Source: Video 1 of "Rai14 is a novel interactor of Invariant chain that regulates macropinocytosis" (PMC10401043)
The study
The authors study Rai14 (retinoic acid-induced 14), a poorly characterised ankyrin-repeat protein previously linked to actin and to membrane shaping. They test whether it is connected to Invariant chain (Ii, CD74), the chaperone of MHC class II, and what it does in antigen-presenting cells, using the human melanoma line MelJuSo as a model and mouse bone marrow-derived dendritic cells.

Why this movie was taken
It is part of the basic description of where Rai14 is in living cells. MelJuSo cells were transfected with Rai14-GFP (green), so green shows the tagged, introduced Rai14; there is no second marker. Single panel, cropped, live at 37°C on a spinning disk confocal microscope, one image every 2 s. The printed clock (min:s) runs from 00:00 to 03:18 over 100 frames. No scale bar is visible in the frames supplied. No knockdown or drug treatment is mentioned for this movie.

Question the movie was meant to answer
Where in a living cell is Rai14-GFP found, and does its distribution change over a few minutes, and if so how?

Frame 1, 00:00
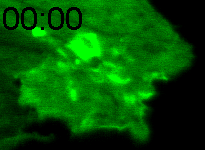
This is the margin of a melanoma cell, where actin polymerisation normally pushes the plasma membrane out into lamellipodia and ruffles, while contractile bundles brace the concave stretches between them. MelJuSo cells make MHC class II and its chaperone Ii, and so stand in here for antigen-presenting cells, in which the same cortical actin also drives macropinocytosis. Rai14 carries ankyrin repeats and a long coiled-coil region; other work ties it to actin and to curved membrane, so it could be recruited from the cytosol wherever either is being remodelled. The movie asks whether it is, and whether those sites turn over within minutes.

At the start, Rai14-GFP is split between a diffuse, probably cytosolic pool filling the cell and concentrated sites. It accumulates in patches at the jagged, protruding margin, along a thin line tracing a concave edge, and in short curved streaks further in, which could be dorsal ruffles or folded membrane. The most intense structure, deeper in the cell, has a dimmer centre; it might be a ruffle cup, protein around a vacuole, or an aggregate of overexpressed protein. With no actin or membrane marker, and brightness near saturation there, one frame cannot decide; its behaviour over time should help.

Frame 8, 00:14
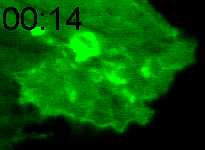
The margin is remodelling within seconds, and Rai14-GFP does not simply follow protrusion. The cell fills the indentation between its pointed corner and lower lobe with a new sheet, probably a lamellipodium pushed out by branched actin. This sheet holds mostly diffuse Rai14. The Rai14 rim that lined the indentation fades, while a compact patch appears behind the advancing edge by 00:08 and brightens to 00:14. It may be rim protein left behind, or fresh recruitment to a fold or ruffle; one label cannot separate these.

Meanwhile the lower lobe pulls back, mostly by 00:08, and a thin Rai14 line follows the retracted, scalloped edge. This could mean Rai14 favours bent or contracting cortex, although a thicker, folded edge would also look brighter. My earlier phrase "protruding margin" was therefore too broad.

The intense hollow structure barely changes, so it is more stable than the edge, but its identity remains open.

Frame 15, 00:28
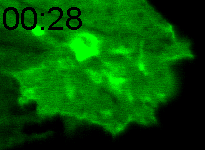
The margin keeps exchanging protrusion for retraction, and Rai14-GFP again marks the edges that pull in. The pointed corner narrows from a blunt lobe to a spike. As it does so, Rai14 builds into a thin line on the concave edge above it from about 00:18, and from 00:24 into another along its underside. Meanwhile the neighbouring sheet advances until about 00:22, stalls, and just begins to back off by 00:28 as a rounded lobe holding mostly diffuse Rai14; its soft outer edge suggests that it is thin or lifting out of focus. This fits a link to retracting or inwardly curved cortex, although edge folding could still explain part of it.

Where the sheet meets the lower lobe, the cleft narrows without closing, and small Rai14 patches appear behind it from about 00:24. The earlier compact patch draws out into a thin line by 00:28, which fits a fold, ruffle or actin bundle better than a static aggregate. The hollow structure remains largely unchanged.

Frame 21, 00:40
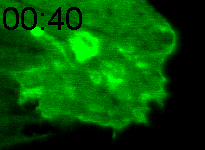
Retraction now dominates this margin, and Rai14-GFP gathers on edges as they withdraw. The rounded sheet is a useful comparison with itself: extended, or just starting back, it had a soft, Rai14-poor edge; as its withdrawal continues, the edge turns scalloped and gains a thin Rai14 line from about 00:36. The line thus appears some 8 s after the retreat began, not at its onset. The pointed corner holds until about 00:34, then collapses within roughly 4 s. By 00:32 an arc of Rai14, apparently the earlier concave-edge line, lies well inside the sheet at its base; the corner then withdraws almost onto this arc, which becomes part of a continuous rim around the blunt corner. Here the line existed before the edge reached it, so retraction did not have to create it. That rim bulges outward, so inward curvature of the margin is not required, as I had suggested; contracting cortical actin or folded membrane would fit better. An edge settling into focus could exaggerate the gain on the sheet.

The lower lobe sprouts a fine thread from 00:30. Its tip edges outward until about 00:36 while the margin around its base narrows, so it is more likely a filopodium than a purely passive retraction fibre. Deeper in, the earlier line condenses into a patch, while a new curved streak strengthens from 00:34 between the small bright spot and the unchanged hollow structure, perhaps a ruffle or actin bundle.

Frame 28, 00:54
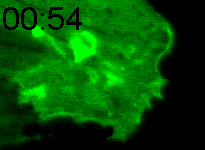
The margin now retracts in some places and spreads in others, and Rai14-GFP again distinguishes the two. Beneath the blunt corner the cortex draws in to a smooth concave bay, lined by a continuous thin Rai14 rim by about 00:48. The lower edge also withdraws into shallow arcs edged with Rai14. Between them, the cell widens the fine thread into a broad tongue between 00:44 and 00:54, holding mostly diffuse Rai14. The thread's outward growth just before suggests a filopodium that guided the new sheet, perhaps through adhesions along its shaft. The adjacent cleft fills over the same seconds, and the Rai14 patch behind it fades, so this pool is released or dispersed rapidly. This fits contracting or tensed cortex, though folding remains possible.

Deeper in, the wedge-shaped patch near the opposite edge strengthens, while the central patch persists. Beside it, a faint dim-centred oval of Rai14, present since the start, narrows to a crescent; it could be a small ruffle cup or a vesicle coat, and its origin was not seen. The hollow structure becomes slightly smaller and more angular, so it is slow to change rather than fixed, which makes an inert aggregate somewhat less likely.

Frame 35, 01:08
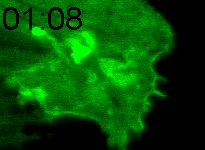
The margin between the bay and the tongue withdraws but stays pinned at a few points, and Rai14-GFP lines the cortex strung between them. The jagged block below the bay shrinks back, leaving two thin spikes by 01:04, probably retraction fibres held by adhesions, with Rai14 along both the spikes and the hollow between them. Likewise, the lower edge straightens from several scallops into one smooth Rai14-lined arc by 01:08. In other cells, such arcs between adhesions hold contractile actomyosin, so tensed cortex is a plausible site, though curved membrane could also recruit Rai14.

The tongue lengthens with mostly diffuse Rai14. Its outer flank loses its rim as it bulges by 01:00, then regains one by 01:04 as it pulls in; the blunt corner's rim fades as its edge softens. Rai14 thus reassembles within seconds.

Deeper in, the central patch spreads into a fan, perhaps an unfolding ruffle. The hollow structure's wall thins and breaks up on one side, further weakening the inert-aggregate idea.

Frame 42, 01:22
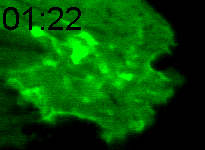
The cell re-spreads below the bay, using the two spikes as its framework. The lower spike lengthens and widens by 01:12, and the gap between them fills into one lobe by 01:16. That growth means the spikes were not simply passive retraction fibres, as I suggested. The new sheet holds mostly diffuse Rai14, but lines persist where the spikes stood, and by 01:22 a faint veil extends beyond the upper one. Former edges therefore keep Rai14 for several seconds after membrane advances past them, perhaps as actin bundles or folds. The deepening bay stays lined.

The tongue shortens, mainly from 01:16, with slight Rai14 enrichment at its tip by 01:22. On its flank, the Rai14-lined edge curls into a hook, then a small ring by 01:20 as the sheet spreads around it. This could be a folding ruffle or forming macropinocytic cup; uptake is not shown.

The fan splits into patches, one condensing brightly, so ruffle-like remodelling remains plausible. The hollow structure's upper wall straightens into a bar.

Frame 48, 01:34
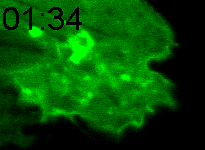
The cell runs one full protrusion-retraction cycle below the bay, and Rai14-GFP reverses with it. The two spikes are absorbed into a broad rounded sheet by 01:26 to 01:28, which holds mostly diffuse Rai14 as the lines from the spikes fade. From 01:30 a thin Rai14 rim returns along the bay side, and by 01:34 the front has drawn back into a concave edge between two points. Rai14 thus leaves and reassembles at the same site within about 10 s, which fits reversible binding to contracting actin or folding membrane.

The small ring opens out by 01:26 to 01:28 and becomes a hooked, Rai14-lined edge as the surrounding sheet withdraws. That favours a marginal fold over the macropinocytic cup I suggested. At the tongue, Rai14 forms a line across the base by 01:26 to 01:28, while the tongue is still fully extended; the sheet beyond then thins and draws back toward that line. As at the corner earlier, the line comes before the retreat, so it may mark where contractile cortex begins behind a thin sheet. The cell also fills part of the neighbouring arc from 01:28, probably by spreading a thin sheet; the arc's rim fades there but persists farther along.

Deeper in, one small patch shrinks and vanishes, while a rounded patch with a brighter spot appears near the opposite edge by 01:32. The hollow structure's wall closes again around its dim centre, so it remodels slowly rather than disassembling.

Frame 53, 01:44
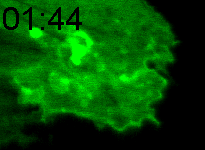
The cell spreads a thin veil across the mouth of the bay while it pulls in the block below, and Rai14-GFP again enriches on the withdrawing side. By 01:38 a Rai14-poor strip reaches from the blunt corner towards the block, leaving a dark gap between them. The gap narrows but is still open at 01:44, so it shows sheet spreading or overlap, not uptake. From 01:40 the block's points draw back and gain a Rai14 rim. Just below, a short Rai14-rich spike lengthens by 01:44; either the cell extends it or it is left tethered as the neighbouring edge retracts.

The tongue finishes collapsing by about 01:38, its edge settling just outside the Rai14 line that had formed across its base. The thin sheet that had partly filled the lower arc is gone by about 01:42, and one continuous Rai14 rim then runs along the arc to the former tongue. This rim was largely laid down before the edge arrived, so tensed cortex at the base of the sheet is a good candidate, with folding or a step in cell thickness still possible.

Deeper in, small patches beside the bright central one disperse by 01:40; a curved streak then links it towards the bay by 01:44, perhaps a new fold or actin bundle. Near the opposite edge, the newly appeared rounded patch brightens around its central spot. The hollow structure changes little.

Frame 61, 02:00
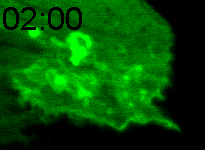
The cell seals the bay with spreading sheet and pushes out a long spike beside the withdrawing block. The gap narrows to a slit by 01:46, is still faintly open at its outer end at 01:50, and is gone by 01:52, leaving a smooth, Rai14-poor front by 01:54. Rai14 disappears from the block's side of the gap, but a streak persists well behind the new edge before separating into spots by 02:00. This could be a fold or actin bundle left after closure; no vacuole is seen to leave the gap.

The spike's tip advances beyond the former margin until about 01:58, so the cell extends it rather than merely leaving it tethered. Because it stays Rai14-rich, withdrawal is not required for enrichment; bundled actin or strongly curved membrane may suffice. The notch above it deepens from 01:54, gaining a Rai14 rim and patches behind it.

Along the lower arc, thin sheet spreads past the Rai14 line, which dims by 02:00. The rounded patch near the opposite edge condenses around its bright spot, which becomes one of the brightest internal sites by 01:50 and stays so. It formed within about half a minute, so bright internal Rai14 need not be an old deposit. The hollow structure remains largely unchanged.

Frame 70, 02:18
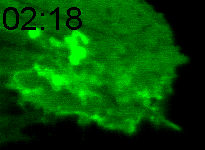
The cell advances its upper front into a pointed protrusion, while the margin around the spike spreads and then pulls in. The new point grows from a bulge at about 02:08 to a sharp tip by 02:16, yet holds only diffuse Rai14. Pointed shape or protrusion alone is therefore not enough for enrichment, and the Rai14-rich spike probably differs in its actin or membrane folding.

That spike's tip stays almost still. Rai14-poor sheet widens its underside by 02:06, then withdraws by 02:16, leaving a thin Rai14-lined shaft, probably anchored. Nearby, the old V-shaped rim fades as sheet passes it, and Rai14 gathers at a new corner.

Behind the notch, a Rai14 streak spreads into patches along its edge as thin sheet closes the mouth, leaving a small dark pocket by 02:18. This could be a transient gap or a forming vacuole; uptake is not shown.

Near the opposite edge, Rai14 outlines a dim-centred loop, perhaps a ruffle. The hollow structure's wall opens on one side.

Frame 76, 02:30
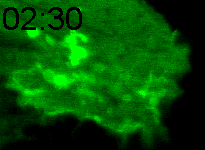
The cell fills the gap between the anchored-looking spike and the lower corner, and Rai14 again lags behind as former edges become interior. The dark pocket shrinks and is gone by about 02:22 with no vacuole moving inward, which favours a transient gap sealed by sheet. A Rai14 patch and streak remain at its inner side, perhaps an actin bundle or fold left by the closing edges.

From 02:20 a Rai14-poor veil spreads below the notch. The spike widens and loses its sharp Rai14 line, and its tip swings toward the lower corner from about 02:24; my suggestion that it was firmly anchored no longer holds. By 02:30 Rai14 instead lines the concave edge leading to its base, while the corner's patch flattens into a band behind new sheet.

The upper point broadens into a blunt lobe and a second point advances beside the closed pocket, both mostly diffuse in Rai14. Along the lower arc, thin sheet withdraws and the Rai14 rim sharpens. The hollow structure changes little.

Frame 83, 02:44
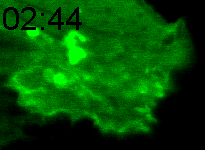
The cell extends a thin spike from the shoulder of its upper front while the margin below contracts, and Rai14-GFP enriches in both. The spike appears as the thin sheet along its flank draws back, so part of it is uncovered, but its tip also advances until about 02:38. It stays Rai14-rich, repeating the earlier finding that enrichment does not require withdrawal; a narrow actin bundle or tightly curved membrane would fit. From 02:42 Rai14-poor sheet fills the whole angle between the spike and the neighbouring lobe, and the tip advances again. A small dim window lies behind the spike's base. It was there by 02:38, before this sheet spread, and still holds about half the signal of the cytoplasm around it, so it is probably a thin area of the cell rather than a trapped gap.

The point beside the former pocket draws back by about 02:36, and Rai14 gathers into patches at its blunted corner by 02:40. The Rai14 line below breaks into segments from 02:34, with its upper part separating from a short spike. The faint tongues under the lower corner withdraw by 02:42, and a scalloped Rai14 rim sharpens by 02:44, consistent with contracting cortex or folding membrane. Thin sheet meanwhile fills part of the lower arc. The hollow structure changes little.

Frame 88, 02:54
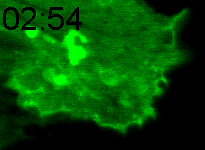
The cell withdraws much of this front while still extending its upper spike, and Rai14-GFP sharpens along the edges left behind. The spike lengthens about as much as it had before 02:44, and Rai14-poor sheet starts to climb its far flank. On the near flank, the web pulls back from about 02:48, exposing the Rai14-rich shaft. A thin Rai14 strand from its base to the neighbouring lobe, faint inside the web since about 02:46, hardly moves as the web's edge retreats nearly onto it by 02:54. It follows the margin that the web had overrun, so this line survived beneath new sheet and then stopped or met its retreat, as a tensed actin bundle might. The dim window behind the strand keeps about half the surrounding signal, so it is thin cytoplasm rather than a sealed vacuole.

The blunted corner draws in around a small notch from 02:48; by 02:54 a Rai14-rich hook and patch almost enclose it, with no uptake shown. The lower corner retracts by 02:48, leaving a continuous Rai14 rim. Behind it, the streak moves inward from about 02:50 and rounds up, as a fold or actin bundle carried rearward might.

Deeper in, a faint rounded Rai14 patch with a brighter outline appears by 02:52, perhaps a dorsal ruffle, and the streak near the hollow structure strengthens. The hollow structure itself barely changes.

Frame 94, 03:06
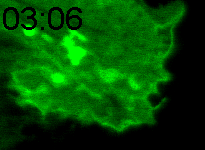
The cell pulls back its middle lobe while spreading further around the upper spike, and Rai14-GFP again distinguishes the two. The lobe withdraws by about 03:00, and the Rai14 strand from the spike's base, almost stationary, becomes part of a continuous rim along the edge left behind. The margin has come back to a line that was already there, which fits tensed cortex behind a thin sheet better than a fold made by the retreat itself. On the spike's other flank, Rai14-poor sheet keeps climbing toward the tip, and the spike's sharp line broadens into a band.

The Rai14-rich hook swings outward by 02:58, opening its notch to the outside, then becomes a short spike and, by 03:06, a webbed point. That argues against a closing macropinocytic cup. Below it the margin draws into a deeper notch, beside which a faint thread at 03:04 is distinct and Rai14-rich by 03:06. It is probably a filopodium, or a fibre settling into focus.

The lower corner's patches disperse as it spreads. Deeper in, the rounded-up spot brightens at 02:56 and fades by 03:00, while a nearby patch condenses into a streak, so internal sites also turn over within seconds. The hollow structure's upper wall narrows to a bar.

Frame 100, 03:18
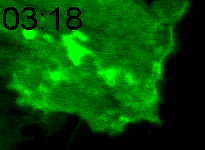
The cell closes its deep notch as the Rai14-rich thread swings across the mouth. By 03:10 the thread encloses a round gap, which shrinks and is gone by 03:14. No vacuole moves inward, so this again favours sealing by sheet over uptake. The point above draws back, and its Rai14 line doubles by 03:14 and thickens into a patch by 03:18, as expected if cortex folds or bundles there. A new Rai14 band below it sharpens by 03:16, then lies behind spreading sheet. At the lower corner, the rim breaks up from 03:12 as the cell spreads a broad lobe, leaving one patch at its shoulder.

Deeper in, the central patch condenses and a strand extends from it toward the hollow structure, which elongates yet persists.

Over three minutes, Rai14-GFP thus combines a diffuse pool, longer-lived internal structures and seconds-scale enrichment at stalled or withdrawing edges, some spikes and recently overrun margins, and is scarcest at advancing edges. Several rims existed as lines inside a sheet before the sheet drew back to them. Contracting actin, folded membrane or both could explain this; one label cannot separate them.

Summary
The margin of this melanoma cell continually exchanges protrusion for retraction, probably through branched actin pushing out sheets and contractile cortex pulling them in. Rai14-GFP fills the cell diffusely and is redistributed locally as the edge changes. Newly spread sheets carry mostly diffuse protein, whereas a thin Rai14 rim lines many edges that withdraw or stall: the blunt corner and bay by 00:54, the lower arc at 01:08, and the middle lobe by 03:00. Across the whole margin the tendency is real but modest: a clear rim lines about a third of withdrawing and of stalled edge, and a fifth of advancing edge. Three times the rim was already a line inside the sheet, and the sheet then drew back to it: the corner (00:32 to 00:40), the tongue (01:28 to 01:38) and the web beside the upper spike (02:46 to 03:00). Rai14 also enriches in growing spikes (until 01:58 and 02:54), but not in the pointed protrusion of 02:08 to 02:16. When sheet overruns a rim or seals a gap (01:52, 02:22, 03:14), Rai14 can linger inside as streaks and patches. Deeper in, some patches come and go, one formed near the opposite edge by 01:50 and persisted, and the intense hollow structure shrank by about a third, mostly between 00:50 and 01:12. No uptake into a vacuole was seen, although the faint dim-centred oval present from 00:00 could be a cup or vesicle whose origin was missed.

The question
Rai14-GFP is found in a diffuse, probably cytosolic pool, along parts of the cell margin, in some spikes, and in internal streaks and patches. Its distribution does change: marginal enrichment forms and fades within seconds, is scarcest where edges advance, and can be left inside and reused as an edge, while the brightest internal structures last for minutes. The frames at 00:00, 00:54, 01:44, 02:30 and 03:18 show this, with 01:22 to 01:34 showing reversal at one site.

The movie answers location and dynamics clearly for this one cell margin, but mechanism only partly. Without actin or membrane markers, or a free-GFP control, it cannot separate recruitment to actin from thicker or folded membrane. In the paper's companion movie of Rai14-GFP with surface-labelled MHC II, the Rai14 lines and rings coincide with MHC II lines, and both rise about twofold over the flat sheet. Extra or folded membrane is therefore likely to contribute at ruffles, although that does not exclude recruitment. Overexpression may add structures, and nothing here addresses Ii.

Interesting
1. Sheets withdraw onto Rai14 lines that already exist. In other cells, a fast-flowing lamellipodium meets a slower lamellum behind it (PMC2535565), and concave edges between adhesions carry myosin II-bearing actin arcs (PMC8391736). Rai14 may mark such a boundary or arc, or only a step in cell thickness. I am fairly confident of the order, but not of its cause. Image Rai14 with F-actin, myosin II and a membrane marker, plus free GFP for thickness, then inhibit myosin or Arp2/3.

2. Rai14 outlasts the edge it marked, remaining for seconds behind new sheet (01:22, 02:00, 02:30). Old bundles or folds may retain it, perhaps through its curvature-sensing ankyrin module (reported for ankycorbin, another name for Rai14, PMC13712265), or the same place may recruit fresh protein. I am moderately confident of the lag. Photoactivation or FRAP at a rim would separate these.

3. The hollow structure and the small bright spot persist, and both shift away from the most active front between 00:00 and 03:18. The spot moves about as far as the fine texture of the upper sheet, while the neighbouring cell stays nearly still, so the cell interior itself is moving, by cell drift or rearward flow. The hollow structure's centre moves nearly twice as far, by about a third of its width, partly because it loses its front-facing wall. It could be vacuole-associated protein or a deforming aggregate. Confidence is low. Test with endogenously tagged Rai14, endosomal and Ii markers, fluid-phase dextran, and actin-flow tracking.

